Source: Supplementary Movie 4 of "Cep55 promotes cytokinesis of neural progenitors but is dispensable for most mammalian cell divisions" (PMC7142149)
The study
The authors made mice lacking Cep55, a protein that in cultured cell lines brings the ESCRT machinery to the midbody, and asked in which cell types it matters for abscission, the cutting of the thin intercellular bridge that joins two daughter cells. They filmed neural progenitors and primary fibroblasts with and without Cep55.

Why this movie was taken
It is the control (Cep55+/+, wild type) for films of Cep55-/- fibroblasts. The cells are primary mouse tail tip fibroblasts (TTFs) grown in a culture dish. It is a single-panel, label-free phase contrast movie, so there are no fluorescent markers and grey levels show only cell shape and optical density. Any arrow was added by the authors to point at an intercellular bridge. There are 12 frames; the printed clock runs from -20 to 90 min, which suggests about 10 min per frame. The text supplied does not define time zero. Scale bar 20 µm.

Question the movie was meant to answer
How does a fibroblast with normal Cep55 behave during cell division, and does it complete it?

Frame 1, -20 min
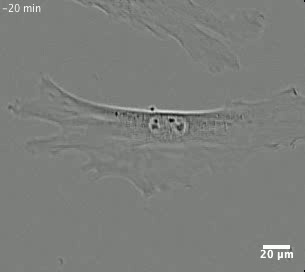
This wild-type fibroblast is still spread and in interphase or, given the negative clock time, probably G2 or early prophase. Its flat lamellae span most of the field. The concave margin beside the nucleus looks taut, as expected of an edge held by contractile actin bundles between adhesions, although actin is not labelled. Granular organelles crowd around the nuclear region, where dense nucleoli are still distinct, so nucleolar disassembly, which normally accompanies entry into mitosis, is not complete. The nucleoli lie in two groups across a broad area about 30 µm wide; this could be one large or lobed nucleus or two close nuclei, and phase contrast does not settle which.

In a normal division, a fibroblast loosens its adhesions and rounds up, a spindle separates the chromosomes, and an actomyosin ring pinches the cytoplasm down to a thin bridge packed with microtubules around the midbody. ESCRT-III filaments then help cut that bridge. In cultured cell lines, Cep55 recruits ALIX and TSG101, which bring in ESCRT-III. This cell has Cep55, so it sets the baseline for the knockout: does it form a bridge, and do the daughters part? No rounding, furrow or bridge is visible yet.

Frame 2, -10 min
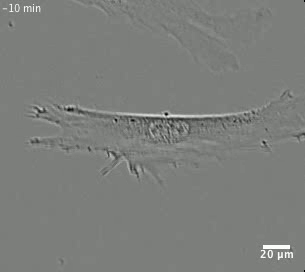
The fibroblast has entered mitosis and is probably in late prophase. The dense nucleoli of ten minutes ago have broken up, and coarse, thread-like texture now fills the nuclear region, as expected when CDK1-cyclin B shuts down ribosomal RNA synthesis while condensin compacts the chromosomes. The threads still lie within an oval outline, so the nuclear envelope may be intact or only just breaking down; phase contrast cannot decide. They run continuously across the gap between the former nucleolar groups, which favours one large nucleus over two.

The cell is also letting go of the dish. Its broad lower lamella has drawn in by roughly 20-30 µm, leaving thin spikes that are probably retraction fibres still attached to the substrate, and the lamella at one end has shortened into narrow prongs. In other cultured cells, mitotic kinases dismantle focal adhesions while RhoA-driven cortical tension begins rounding. Here the cell remains elongated, so retraction has begun but rounding has not.

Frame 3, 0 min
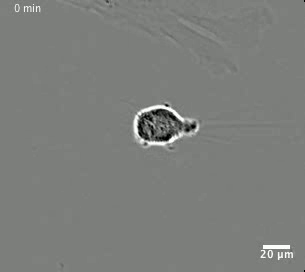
The fibroblast has rounded up for mitosis, and is probably in prometaphase. Within ten minutes a cell more than 200 µm long has pulled into a compact body about 38 by 29 µm. Its strong phase halo shows that it is now thick, so the cytoplasm has been gathered upward rather than lost. In other cells, this takes adhesion disassembly, RhoA-driven cortical myosin contraction and osmotic pressure, which together make room for the spindle. The nuclear outline is no longer distinguishable, which fits envelope breakdown, but the thickness of the cell could also hide it, and no metaphase plate can be made out.

Fine retraction fibres still run tens of micrometres along the old long axis; in other cells, such fibres anchor the mitotic cell and help orient its spindle. The small lobe on that side is probably a tail not yet drawn in, rather than a daughter pinched off by a furrow. Two small new bumps on one margin may be blebs; the bump on the opposite margin is probably the speck that already sat on that edge before rounding. Zero on the clock probably marks rounding.

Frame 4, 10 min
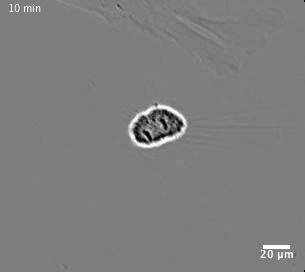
The fibroblast is now probably in anaphase, with its chromosomes split into two sets. Two dense bars, each about 9 µm long, lie roughly parallel and about 15 µm apart, across the line joining them, as expected of sister chromatid sets seen edge-on. Underneath, APC/C has presumably triggered separase to cut cohesin, while spindle microtubules shorten toward the poles and slide apart at the midzone. The chromatin is unlabelled, so this rests on shape.

No plate was caught, so metaphase fell between frames or was hidden in the thick cell at 0 min; that frame may have been later than early prometaphase. In the authors' Cep55-/- film, a cell at the same clock time still shows one single dense plate, which supports reading two bars as separated sets and suggests that the clock starts at rounding rather than at anaphase.

The small lobe has been absorbed, supporting a late-retracting tail. The cell is now a smooth oval, still tethered by retraction fibres. A shallow dent on one margin, between the bars, may be the first sign of furrowing, where midzone signals normally activate RhoA, but there is no clear ingression yet.

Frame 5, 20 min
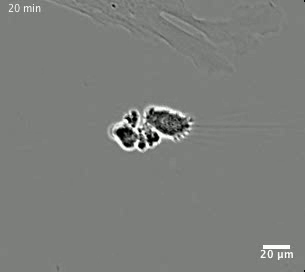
The fibroblast has gone through most of cytokinesis: a deep cleft now separates two bodies where one smooth oval stood ten minutes ago. It cuts in at about the place of the earlier dent, between the former chromosome bars, which supports that dent as the start of the furrow. Underneath, midzone signals presumably activated RhoA, and an actomyosin ring pulled the membrane inward. Granular material still lies at the neck, so the daughters are probably still connected, but the blebs hide any bridge.

The daughters differ. One is a smooth oval about 34 µm long, with short projections on the side facing the retraction fibres, probably the start of re-spreading along them. The other is broken into dense, rounded lobes, some beside the furrow. These are probably blebs, formed where ring contraction raises pressure and the cortex is weak; death of that daughter is less likely but not excluded. The chromosome bars are no longer visible, which fits telophase, though thickness could hide them.

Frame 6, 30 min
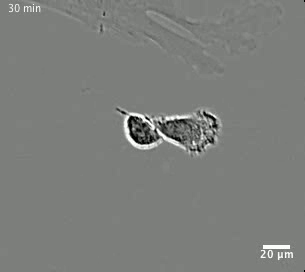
The blebs have been drawn back in, and the daughters have begun to return to interphase shape. The formerly lobed daughter is now a smooth, rounded body about 25 µm across, which argues strongly against death and supports transient blebbing. In other cells, actin reassembles under each bleb and myosin pulls it in.

The other daughter has re-spread into a fan. Its ruffled front advanced roughly 20-25 µm in ten minutes on the side where the retraction fibres lay, so they probably guided it. Falling CDK1 activity presumably lets Rac- and Arp2/3-driven actin growth and new adhesions replace cortical rounding. The rounded daughter lags, perhaps because it has less anchorage. The thin spike on its far side could be a retraction fibre or a new protrusion.

The furrow has narrowed to a pinch where the daughters still meet. A bridge is expected there, but none is resolved, and touching bodies would look similar, so abscission cannot be judged yet.

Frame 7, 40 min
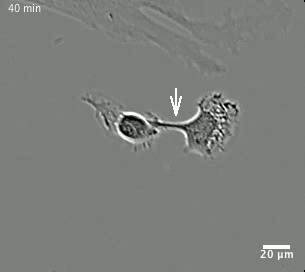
The daughters are crawling apart while still joined, drawing the pinch between them out into an intercellular bridge. A continuous dense strand about 20 µm long and roughly 2 µm wide, marked by the authors' arrow, now spans the gap, so abscission has not happened. Some of its length may be the fanned daughter's tapered tail. Bundled midzone microtubules probably stiffen the core, and Cep55 would be expected at the midbody, but no midbody bulge is resolved.

The fanned daughter does most of the pulling: its ruffled front advanced about 15 µm and its rear moved a similar distance, so it is migrating as well as spreading. Its smooth concave margins flanking the bridge suggest tension. In other cells, high bridge tension can delay abscission. A band of phase-bright vesicles, not seen in the flat parent, now lies behind its ruffles; ruffle-derived macropinosomes are one possible source, but lipid droplets or lysosomes revealed by flattening would look similar.

The rounded daughter is catching up. A thin lamella now reaches about 25 µm beyond its still-thick body, where the lone spike stood, so that spike probably marked or guided this protrusion.

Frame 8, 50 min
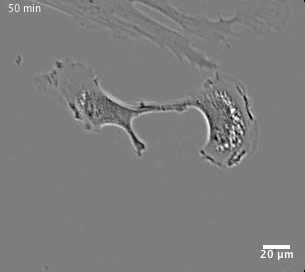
The daughters have both flattened and pulled further apart, stretching the connection between them from about 20 to roughly 40 µm. Formerly one dense strand, it is now paler, with two or more parallel lines, dense spots and a small knob near the less advanced daughter. The knob could be a midbody, a bridge remnant or folded membrane. The track looks continuous, but tapered tails lying side by side after abscission would look similar. The authors' arrow is gone, but that is no evidence of a cut: in their matched Cep55-/- film the arrow also marks one frame while the link persists for another half hour. Cutting is possible here but not shown.

The rounded daughter has lost its halo and spread fast, its front advancing about 25-30 µm, as if mitotic cortical tension has now relaxed there too. Its new side arm ends where short spikes sat at 40 min, so old attachments probably hold it. The fanned daughter's ruffles have given way to a broad, thin lamella, while its rear margin moved forward and stayed smoothly concave, suggesting continued contractile pull.

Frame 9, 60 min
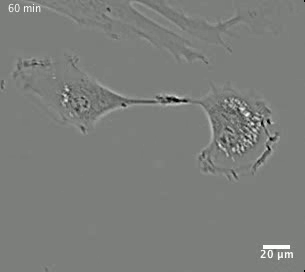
The daughters keep crawling apart, and the link between them has grown to roughly 55 µm while thinning unevenly. Next to the formerly rounded daughter it is now one dense, straight strand, which weakens the side-by-side tails idea there. Further along it becomes a jagged clump about 20 µm long, then a faint thread about 10 µm long reaching the fanned daughter. The clump could be ruffled or folded membrane on the bridge, perhaps hiding the midbody, or a tail crumpling after it was cut. The thread could be live bridge or only a retraction fibre, so abscission is plausible but still not shown.

The formerly rounded daughter has let go of its side arm, while its front advanced nearly 20 µm. A small dense knob beside its tail may be what is left of the arm, or the knob that sat at this end of the link at 50 min. Losing a competing adhesion probably helped it polarise away from its sister. Dense spots in its nuclear region may be reforming nucleoli, as expected in early G1.

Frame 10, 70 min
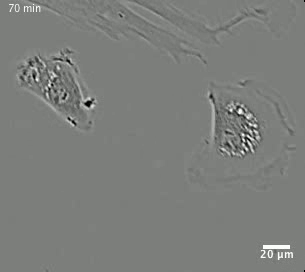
The daughters have separated: the link is gone, and bare dish, about 85 µm wide, lies between them. The final break therefore came by 70 min, about an hour after probable anaphase, so this wild-type cell completes division. ESCRT-III may have made or weakened the cut, but in other work most wild-type fibroblasts showed no detectable ESCRT-III at the bridge [PMC9730121], and human fibroblasts replated after suspension can rupture it by crawling apart [PMC5823655]. Rupture by traction is therefore at least as plausible here, and an earlier cut followed by tail release is not excluded.

The formerly rounded daughter pulled in its whole tail, leaving a dense knob on its rear. The jagged clump at 60 min probably collapsed into that knob, perhaps carrying the midbody remnant. The link therefore most likely parted on the sister's side of the clump, in the faint thread. This daughter also shortened, and its thin front crumpled into ruffles without advancing, as if myosin contraction was suddenly unopposed.

The fanned daughter barely recoiled. A small dense spot marks the thread's former base, its concave rear has straightened, and its lamella has spread about 10-15 µm further.

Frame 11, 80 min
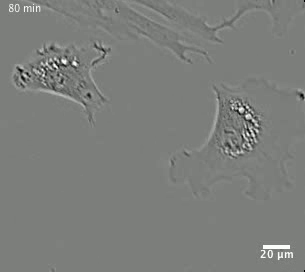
The daughters stay fully apart, with bare dish between them, and both are now spreading as independent interphase cells. This supports a completed division.

The formerly rounded daughter has recovered from its recoil. It has pushed out a ruffled arm roughly 25 µm long on the side it had just retracted from, and has grown forked prongs at its rear. Its margins now curve inward between these corners, suggesting that new adhesions bear contractile tension. Its old front has hardly advanced, so it is probably no longer polarised away from its sister, perhaps because release of the bridge let Rac-driven protrusion restart there.

The dense knob on its rear edge has vanished, and a spot about 4 µm wide now lies inside the cell outline nearby. Probably the collapsed tail flattened as the edge spread past it; the spot could contain a midbody remnant, on or inside the cell, but phase contrast cannot tell.

The fanned daughter has lost the thread's dense base and extended its lamella 10-15 µm sideways, making its rear concave again.

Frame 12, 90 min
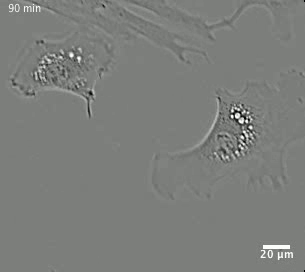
The daughters are finishing their return to interphase form, and no link reappears between them, so this wild-type fibroblast has completed division. One cell sets a reference, not a rate, for the knockout.

The formerly rounded daughter has turned its ruffled arm and crumpled front into a thin lamella, which spread roughly 10 µm along the side opposite its rear. Actin growth and new adhesions are probably outpacing contraction there. Its rear prongs have drawn together into one dense tail about 15 µm long, so the lost polarity I inferred at 80 min now looks brief. The dense spot persists at the tail's root, as the edge withdrew to it. That fits a compact object such as a midbody remnant, but folded membrane remains possible.

The fanned daughter has extended its side lamella another 10-12 µm, lengthening its taut concave rear, while part of its front margin has drawn back onto short spikes. An oval nuclear outline is now clearer, consistent with a re-formed early G1 nucleus.

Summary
Division reshapes a fibroblast's cytoskeleton and adhesions so that it can separate its chromosomes, pinch in two and re-spread. This wild-type cell was flat with dense nucleoli at -20 min. By -10 min the nucleoli had broken up and the lamellae were retracting, and by 0 min it had rounded, leaving retraction fibres on the dish. Two parallel dense bars at 10 min were probably separated chromosome sets in anaphase. A deep furrow, presumably cut by an actomyosin ring, divided the cell by 20 min, and one daughter's probable blebs had resolved by 30 min. The daughters then regained adhesion and crawled apart, drawing out a bridge about 20 µm long at 40 min and a link of about 55 µm at 60 min. By 70 min the link was gone, and one daughter had recoiled. Both kept spreading separately through 90 min. Midbody microtubules presumably filled the bridge, and Cep55 and ESCRT-III may have acted there, but none is labelled.

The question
The movie answers the question clearly for this one cell at the level of behaviour: a fibroblast with Cep55 rounds up, furrows, forms a bridge and completes division. The 0-20 min frames show rounding, probable anaphase and furrowing, 40 min shows the arrowed bridge, and 70-90 min show two separate daughters. The link was last seen at 60 min, so final separation came 50-60 min after the probable anaphase frame. The answer is partial on mechanism and timing: the link at 50-60 min could already be a cut tail, and traction could have broken it, as happens in human fibroblasts replated after suspension [PMC5823655]. One control cell cannot show that Cep55 is needed, or give a success rate. In the authors' matched Cep55-/- film, the link also disappears between 60 and 70 min, so completing division on this schedule is not by itself a sign of Cep55 function.

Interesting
First, round, phase-bright vesicles absent from the flat parent line up behind the first daughter's ruffles by 40 min, and by 80-90 min crowd beside both nuclei, a few reaching about 4 µm. They could be macropinosomes made by the ruffling edges, or lipid droplets or lysosomes. Similar vesicles fill both Cep55-/- daughters by 60 min, so they do not depend on Cep55. Their presence is clear but their identity is not; a fluorescent dextran pulse, BODIPY and LysoTracker would separate these.

Second, one daughter re-spread first, on the side where retraction fibres were visible. The fibres may carry adhesion memory into G1. Confidence is moderate, from one cell; micropatterned adhesion or laser cutting of fibres on one side would test it.

Third, the dense clump on the link at 60 min apparently collapsed into one daughter at 70 min, and a dense spot remained at its tail's root at 90 min. This could mean one-sided inheritance of the midbody remnant. In a labelled film of an immortalized wild-type fibroblast from the same study, a tubulin-positive remnant stays on one daughter's edge for over an hour after separation. Confidence here is still low, since folded membrane would look similar. Filming tagged MKLP1 with a microtubule dye and CHMP4B would identify the remnant and distinguish ESCRT cutting from rupture.

